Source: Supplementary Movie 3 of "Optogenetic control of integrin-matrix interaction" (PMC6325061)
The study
The authors built a human αVβ3 integrin carrying a plant phytochrome-interacting domain (PIF6 variant) in its extracellular part ("OptoIntegrin") and glass coated with the plant photoreceptor phytochrome B ("OptoMatrix"). Phytochrome B is known to bind PIF6 after 660 nm red light and to release it after 740 nm far-red light. They test how cells carrying this integrin respond to the coated glass under each light.

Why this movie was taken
It is the HEK-293T example in a set of live recordings of three cell lines. HEK-293T cells stably expressing OptoIntegrin were detached, seeded on OptoMatrix, kept under 740 nm until imaging began, then lit with 660 nm and later 740 nm. Single panel, greyscale transmitted light, no fluorescent marker; 37 °C, 5% CO2. The light in use and the time in minutes are printed on the frames (0 min at 660 nm; 50 min at 740 nm). Scale bar 50 µm. The text given does not explain the red arrows.

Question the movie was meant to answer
Does the shape or attachment of these cells on the coated glass depend on the wavelength of light, and if so how and when?

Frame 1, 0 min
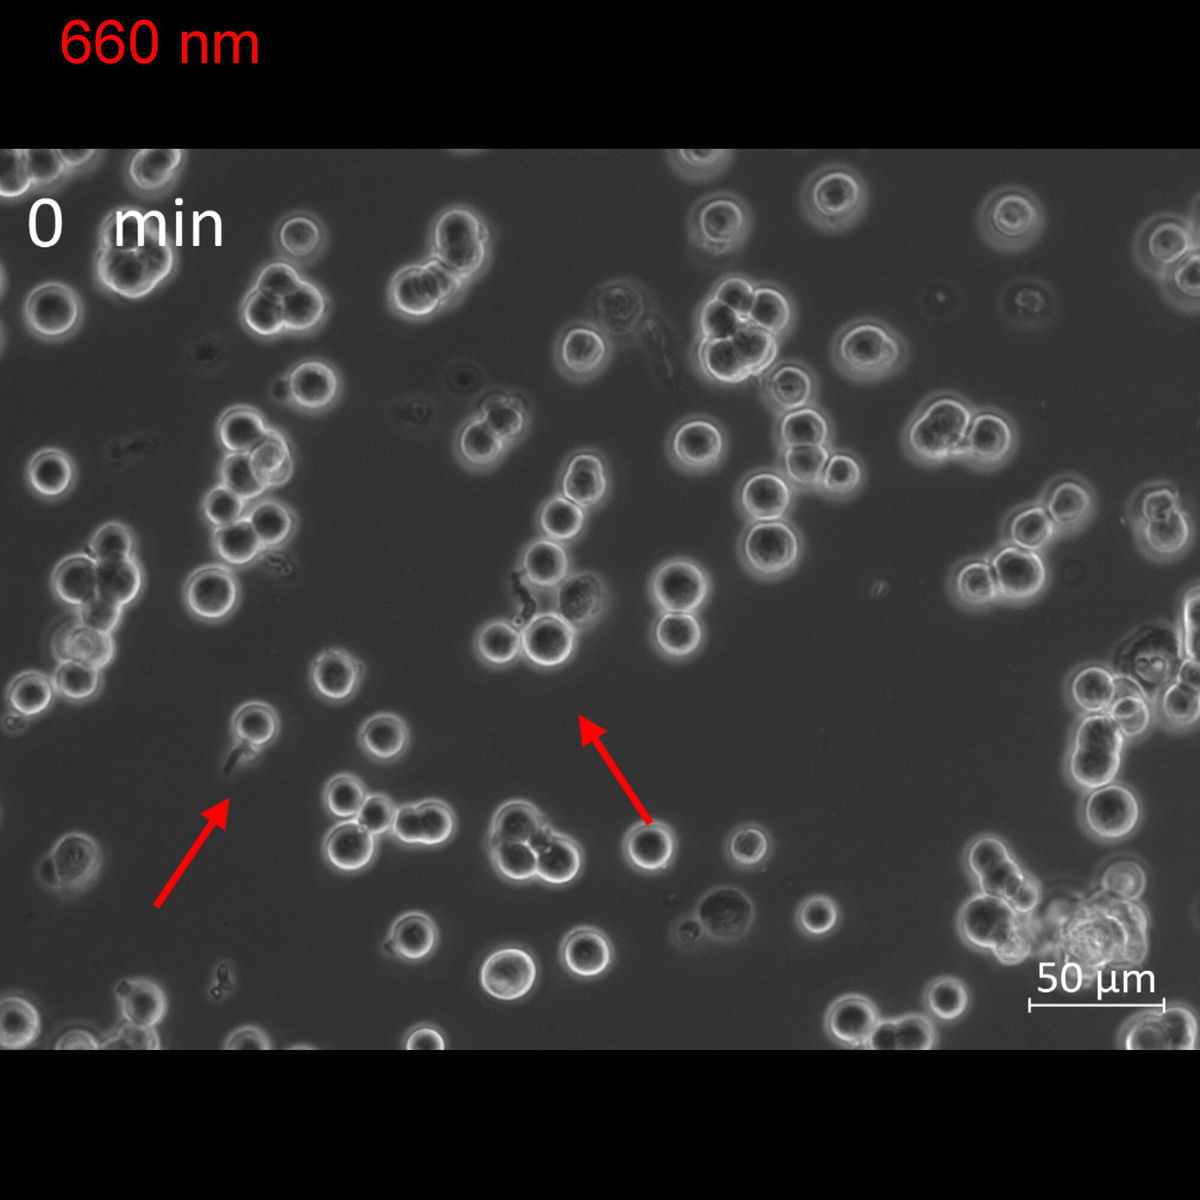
These HEK-293T cells sit on a light-switchable substitute for extracellular matrix. Normally, integrins bind matrix ligands outside the cell and couple through talin and other adaptors to actin; clustered integrins then signal through FAK, Src and Rac, so that actin polymerisation pushes the membrane outward and the cell flattens. Here the PIF6 tag on αVβ3 should grip phytochrome B on the glass only after red light, so the experiment asks whether a wavelength alone can start that sequence, and whether far-red can undo it.

The cells are still in their detached, unspread state: nearly all are smooth spheres roughly 15–20 µm across with bright phase halos, meaning they are thick and have little contact area with the glass. No cell shows a clear lamella, so cortical actomyosin tension is probably setting their shape. Many sit in pairs, chains or clumps, probably through cell–cell adhesion or incomplete dissociation, and a few dull, granular cells are probably dying or dead.

This fits phytochrome B held in its non-binding form by the earlier 740 nm light, with 660 nm only now starting. But freshly seeded cells are round anyway, so this frame is a baseline and cannot by itself show light control.

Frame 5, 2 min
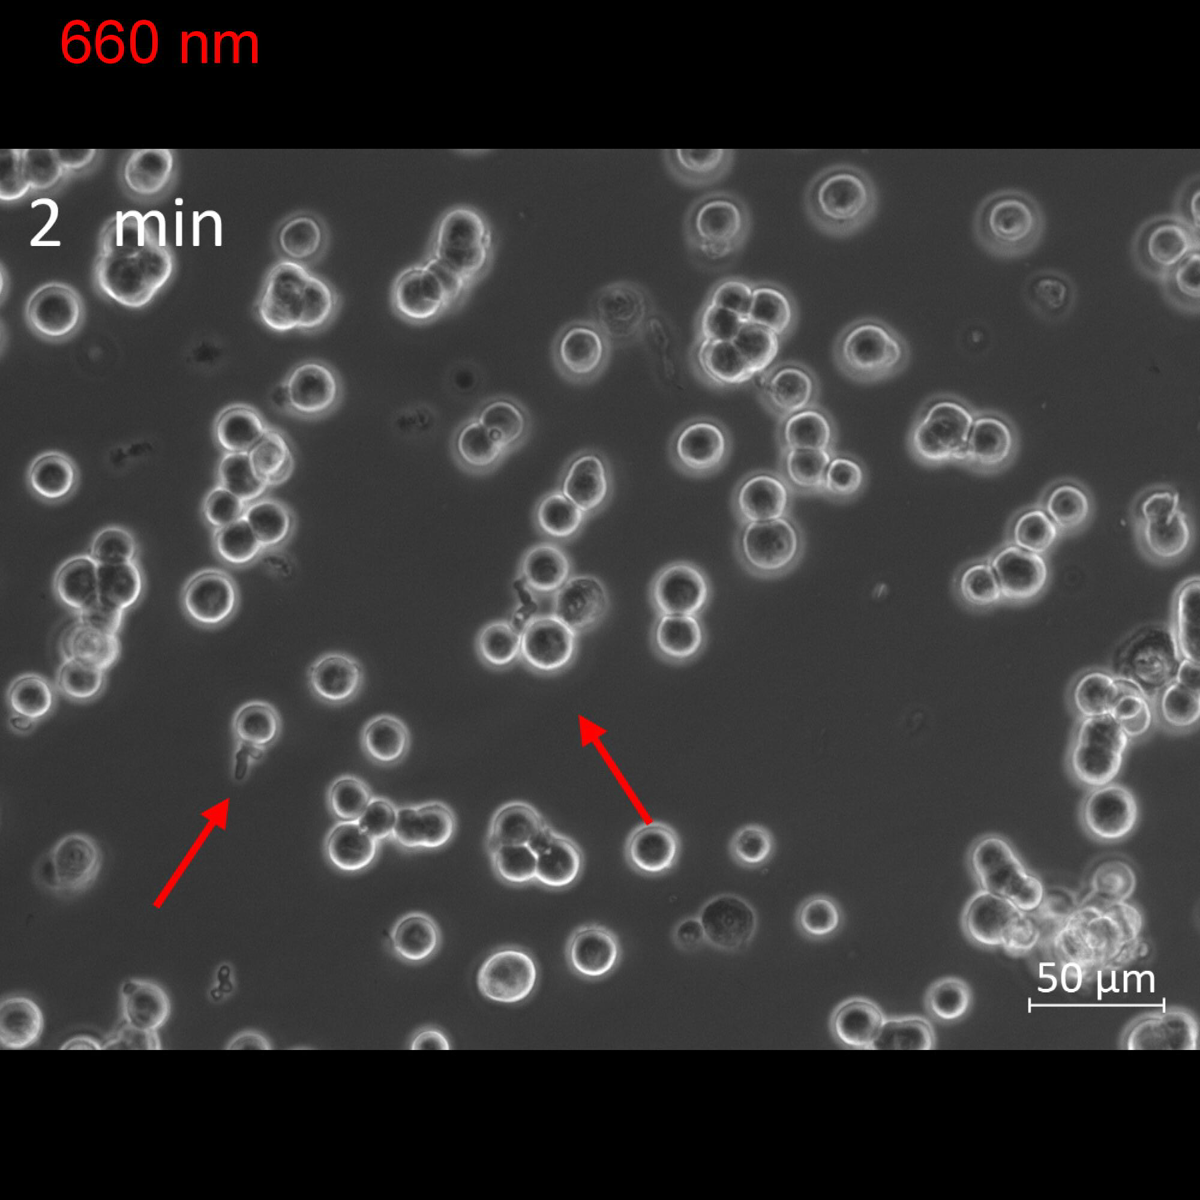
The cells have not begun to spread after two minutes of 660 nm: they keep their round outlines and bright halos, and none has put out a lamella. This says little against the light switch. In other work, phytochrome B photoconverts and binds PIF domains within seconds to minutes, depending on light intensity, whereas integrin clustering, talin–actin coupling and membrane protrusion usually take many minutes to flatten a cell. The first OptoIntegrin bonds could therefore already be forming under the cells, but transmitted light cannot show them.

Some cells still look only loosely held. The three-cell clump near the upper left has turned and its members overlap more, and a nearby pair toward the middle has also shifted its arrangement, while many neighbours barely moved. This is probably passive rocking or settling of cells joined to each other, with few firm contacts to the glass, rather than active crawling.

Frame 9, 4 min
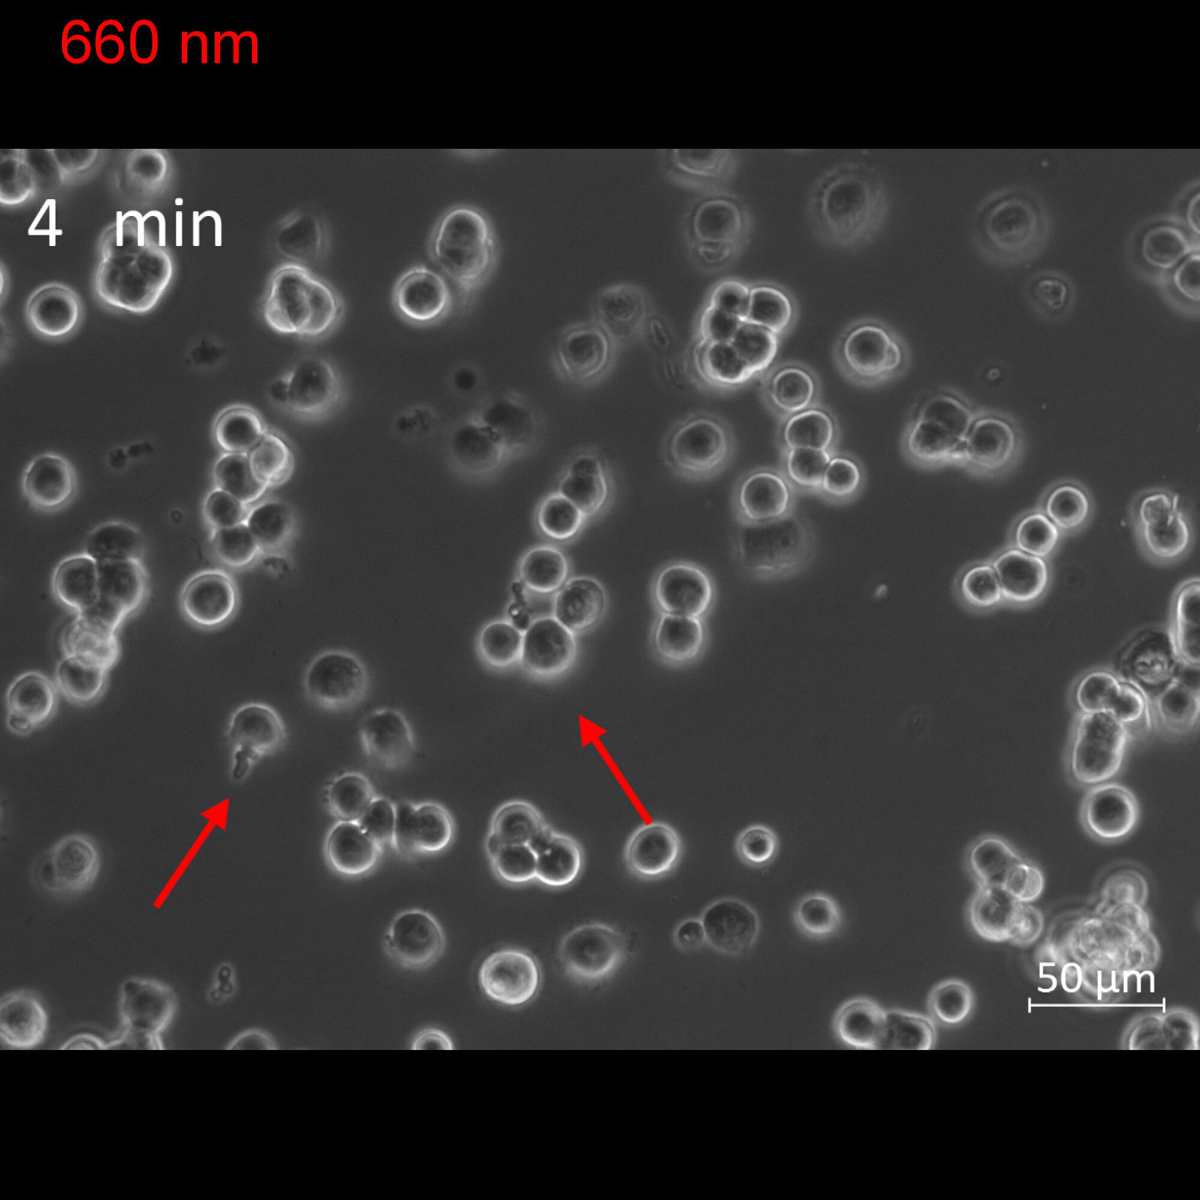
Some of the cells have begun to flatten onto the glass, sooner than I suggested in the last note. The lower cell of a pair right of centre shows it best: over these two minutes it progressively widens, loses its phase halo and becomes a dim, granular disc with a soft edge, so it is thinning as its contact area grows. Several single cells and both members of a central pair change similarly. Close neighbours stay sharp and bright, which argues against a general focus drift.

OptoIntegrin–phytochrome B bonds are probably now numerous enough to engage actin, with protrusion overcoming cortical tension, though transmitted light shows neither. Many cells remain spherical, perhaps because of differences in OptoIntegrin level, initial glass contact or cell–cell adhesion.

The timing fits activation by 660 nm, but cells settling and spreading through their own integrins could look alike; far-red reversal will be the stronger test.

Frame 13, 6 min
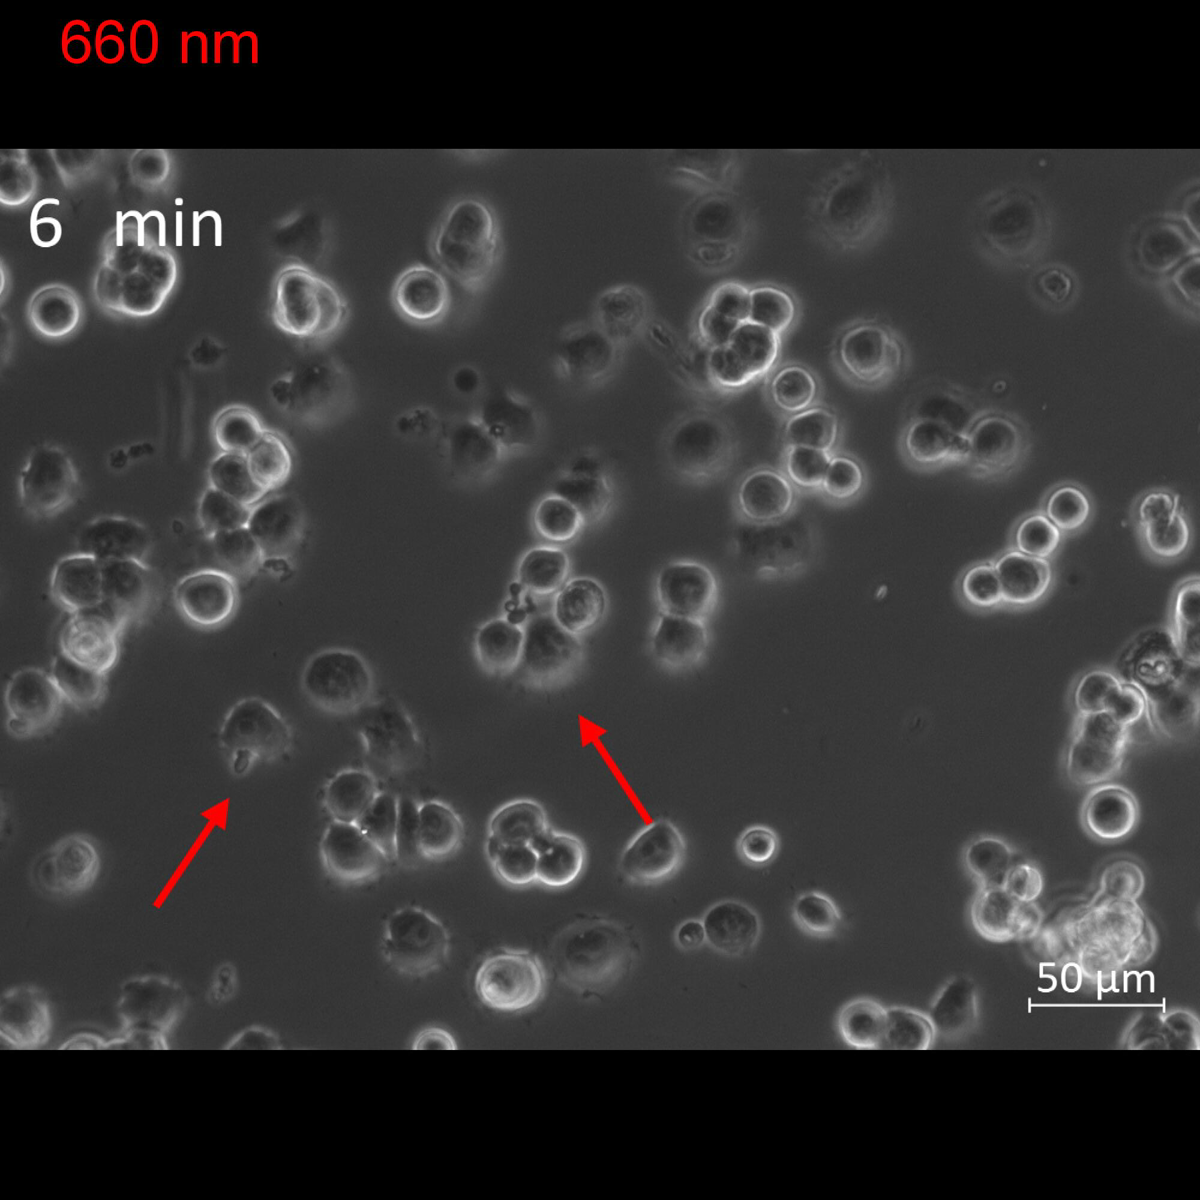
Spreading is now recruiting more cells, and it starts where a cell has free glass beside it. In the central cluster, the lowest cell steadily loses its halo along its outer side and pushes out a soft, thin fringe, while its borders with its neighbours stay defined. Cell–cell adhesion probably restrains those sides, and only membrane over phytochrome B can form new OptoIntegrin bonds.

Other cells break their round symmetry. A single cell near the left edge goes from a smooth bright sphere to a dim one with a ragged outline, another below centre gains short projections around its rim, and the cell at the left arrow becomes broad and angular. These projections are probably actin-based filopodia or small ruffles probing for anchorage, though small blebs could look similar. This makes active protrusion likelier than passive settling.

The chain at right and several single cells remain bright and round, so the response is still unsynchronised. Spreading through native integrins is not excluded.

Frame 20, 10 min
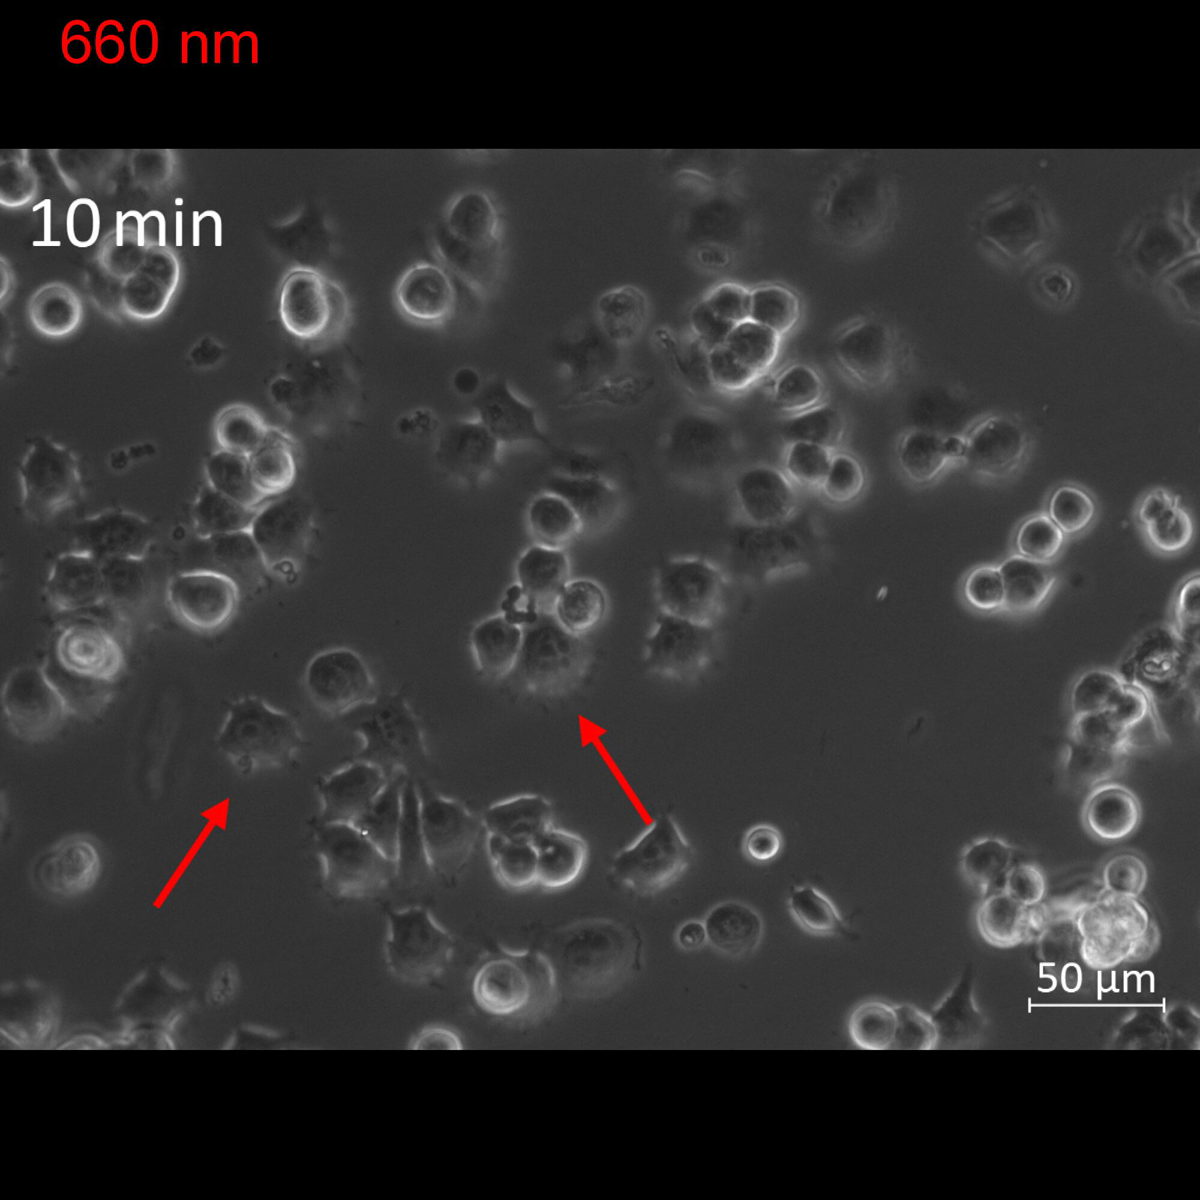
The spreading cells are now gripping the glass firmly enough to pull on it. Fringed discs have become polygons: the cell below centre draws out into corners with inward-curving sides between them, the cell just right of the lower four-cell clump, already straight along one side at 6 min, sharpens that side's ends into corners, and a cell above centre gradually extends a pointed arm. Concave edges between fixed points are typical of actomyosin tension held by adhesions, so OptoIntegrin bonds are probably linked to actin and carrying load. The rim projections seen at 6 min persist and sharpen, for example around the left-arrow cell, which favours filopodia or retraction fibres over blebs.

The response is broader too: both cells of the central pair now have ragged, flattened margins. Cells perched on neighbours largely stay round, probably for lack of contact with phytochrome B, but some isolated spheres also lag, so access alone does not explain the delay. Native integrins could still contribute.

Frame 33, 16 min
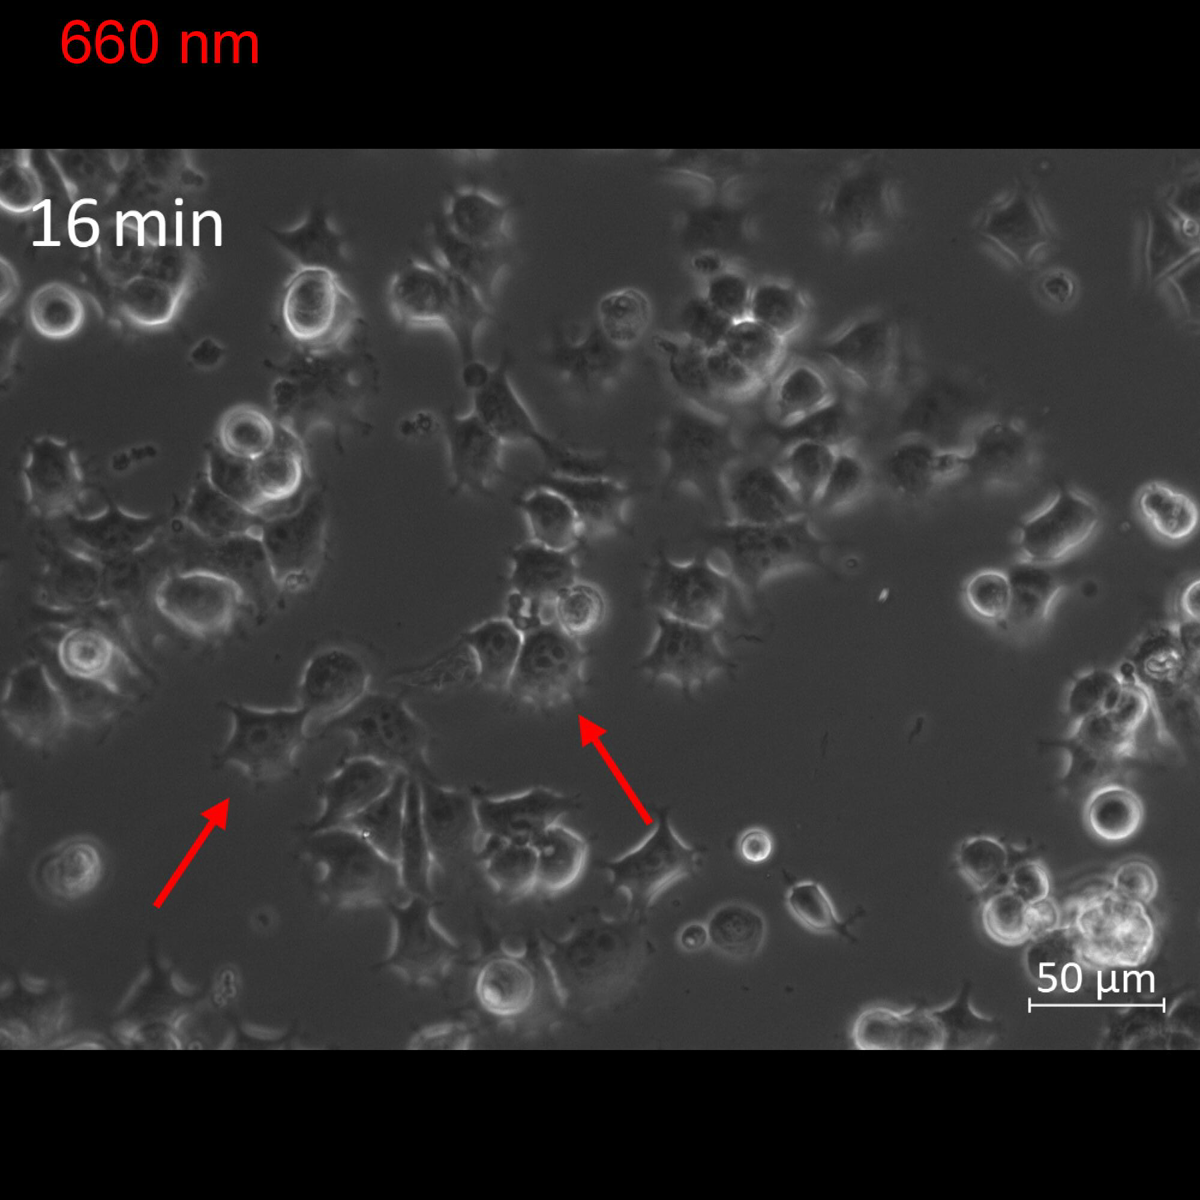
Spreading is giving way to contractile shaping: the flattened cells now concentrate their grip at fewer, stronger anchor points. The left-arrow cell exchanges its many rim spikes for a few drawn-out corners with concave sides, and the cell right of the lower clump becomes a four-pointed star. Small adhesions have probably either matured under actomyosin load or let go. Spreading also brings separate cells together: the left-arrow cell reaches its rounder neighbour at about 13 min and stays joined to it. Dark spots resembling nucleoli now show in several cells, as expected once cell bodies thin.

Late responders are joining. In the chain at right, which was still round at 6 min, the top cell is becoming angular by 10–12 min; by about 14 min it and its neighbour look like one flattened body. They have probably pressed tightly together, though fusion cannot be excluded. The upper cluster also dims and spreads at its margins.

Some isolated spheres, including one near the right edge, have not changed. They may have little surface OptoIntegrin, or be mitotic or dying. Native integrins remain a possible contributor.

